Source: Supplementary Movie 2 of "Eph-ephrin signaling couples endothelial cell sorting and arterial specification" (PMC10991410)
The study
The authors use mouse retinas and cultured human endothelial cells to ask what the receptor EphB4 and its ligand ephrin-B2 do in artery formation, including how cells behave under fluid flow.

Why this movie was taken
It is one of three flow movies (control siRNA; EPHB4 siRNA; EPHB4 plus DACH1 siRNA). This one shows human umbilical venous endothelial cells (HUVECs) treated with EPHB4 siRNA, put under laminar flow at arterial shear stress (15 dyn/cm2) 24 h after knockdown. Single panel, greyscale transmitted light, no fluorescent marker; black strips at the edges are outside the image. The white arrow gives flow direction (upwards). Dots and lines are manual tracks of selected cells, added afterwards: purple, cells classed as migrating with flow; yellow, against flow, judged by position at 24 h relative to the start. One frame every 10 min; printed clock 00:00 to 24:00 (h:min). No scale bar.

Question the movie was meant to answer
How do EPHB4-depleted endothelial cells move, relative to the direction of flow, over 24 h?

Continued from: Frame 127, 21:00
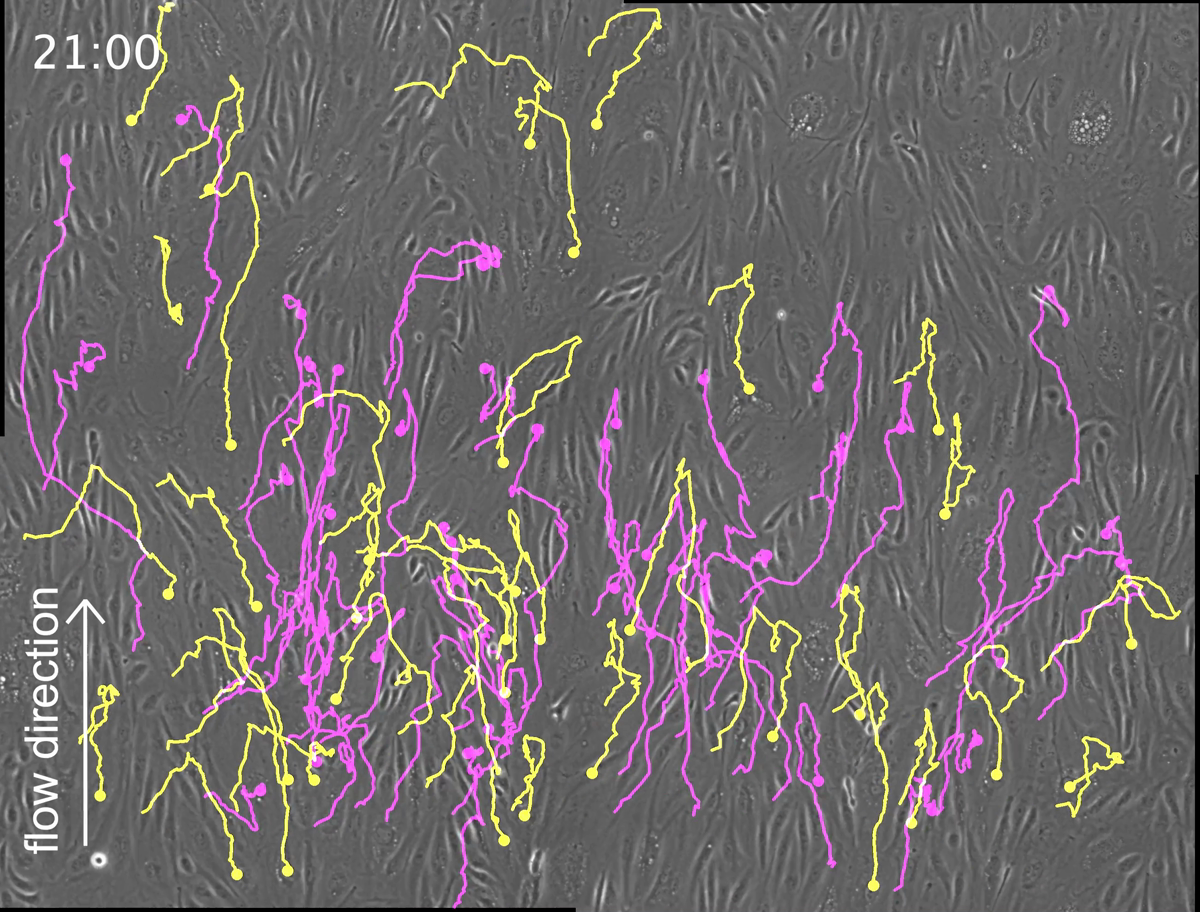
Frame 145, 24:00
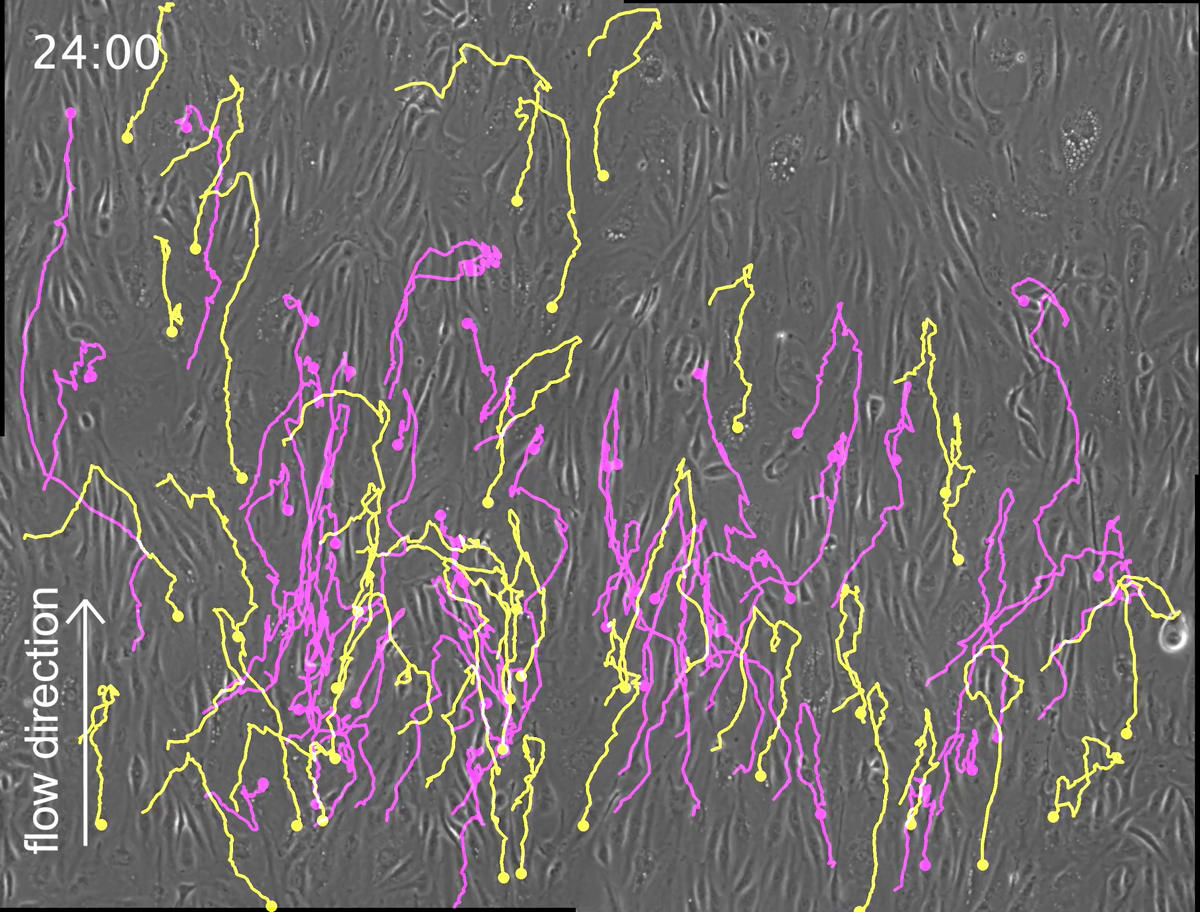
The layer is ending the 24 h mainly in upstream migration, after starting almost entirely downstream. Nearly all against-flow cells still advance, typically by about half to one cell length, and two go further; a couple stall, and others reach the upstream image edge. About half of the with-flow cells now crawl upstream too, one almost back to its start, while others hover or turn sideways. Only a few make clear downstream gains, which argues against drift.

The 24 h classes therefore record where a cell finished, not how it is polarised now: many with-flow cells are keeping part of an early downstream lead. EPHB4-siRNA cells can evidently turn against flow, probably by slow, unsynchronised repolarisation. In the companion control movie, only about one in five tracked cells ends against flow, compared with more than two in five here, and the control with-flow cells still creep downstream at this time. Losing EphB4 therefore appears to favour turning, with one movie per condition.

Most slender cells, over four in five, now lie near the flow axis, the tightest alignment of the movie, with a few oblique streams left. The refractile cell near the upstream edge vanishes just after 22:40 without leaving daughters, which favours detachment, perhaps after death.

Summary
HUVECs depleted of EphB4 by siRNA responded to arterial shear in phases. Between 00:00 and 06:00 most tracked cells crawled downstream, including many later classed as against flow. In other work, early laminar shear activates Rac at the downstream edge [PMC5708838], which probably contributes here. From 06:00 to 09:00 the run slowed and individual cells began to turn. By 12:00 upstream migration dominated the against-flow group. From 12:00 to 15:00 some with-flow cells made long downstream runs while neighbours moved upstream, so the headings diverged within one layer. After 18:00 downstream migration faded, and by 24:00 about half of the with-flow cells were also retreating upstream. Each cell has probably rebuilt its front-rear axis at its own pace, helped or hindered by neighbours. Meanwhile the layer aligned: orientations were random at 00:00, about two thirds of slender cells lay within 22.5 degrees of the flow axis by 12:00 and over four fifths by 24:00, with a few oblique streams left. Several cells divided between 06:00 and 10:00. Many other rounded, refractile cells disappeared early, probably through detachment. Polarity and EphB4 levels were not visible.

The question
EPHB4-siRNA cells move downstream first, then increasingly upstream, but with mixed net outcomes at 24:00: many with-flow cells remain downstream of their start, although about half are by then heading back. The 06:00 frame shows the shared downstream run, 12:00 the separation of the classes, 18:00 the opposed headings and 24:00 the late upstream shift. Net class therefore does not report current direction. In the companion movies, about 15 of 80 tracked control cells and 14 of 80 EPHB4 plus DACH1 siRNA cells end against flow, compared with about 36 of 80 here. Control cells also start downstream, but those classed as with flow never turn back as a group. EphB4 loss thus appears to promote turning against flow rather than the early run, and the effect appears to need DACH1. The tracks are selected, cells leaving the image may be under-represented and there is one movie per condition, so proportions are uncertain.

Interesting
1. The downstream run precedes unsynchronised turning, in control cells as well. It could be a flow-onset response that must decay before stable upstream polarity forms, with EphB4 perhaps delaying that second step. The sequence is clear, the mechanism a guess. Test: image Rac activity and Golgi position in control and EPHB4-siRNA cells, with sudden or ramped flow.

2. Two adjacent with-flow cells travel downstream together, turn sideways together between 06:00 and 12:00, and remain close and nearly stationary until 24:00. Shared junctions or recent common ancestry could couple their polarity. The pairing is clear, but one pair may be chance. Test: measure heading correlation against neighbour distance, using lineage labels and VE-cadherin disruption.

3. Large, spread, granular cells stay broad among slender neighbours, for example at 12:00 and 24:00. They could be senescent or stressed cells that respond poorly to shear and deflect streams around them. I am fairly sure of their shape, but unsure of their identity and effect. Test: stain for senescence-associated β-galactosidase and p21, then compare neighbour tracks near and far from them.

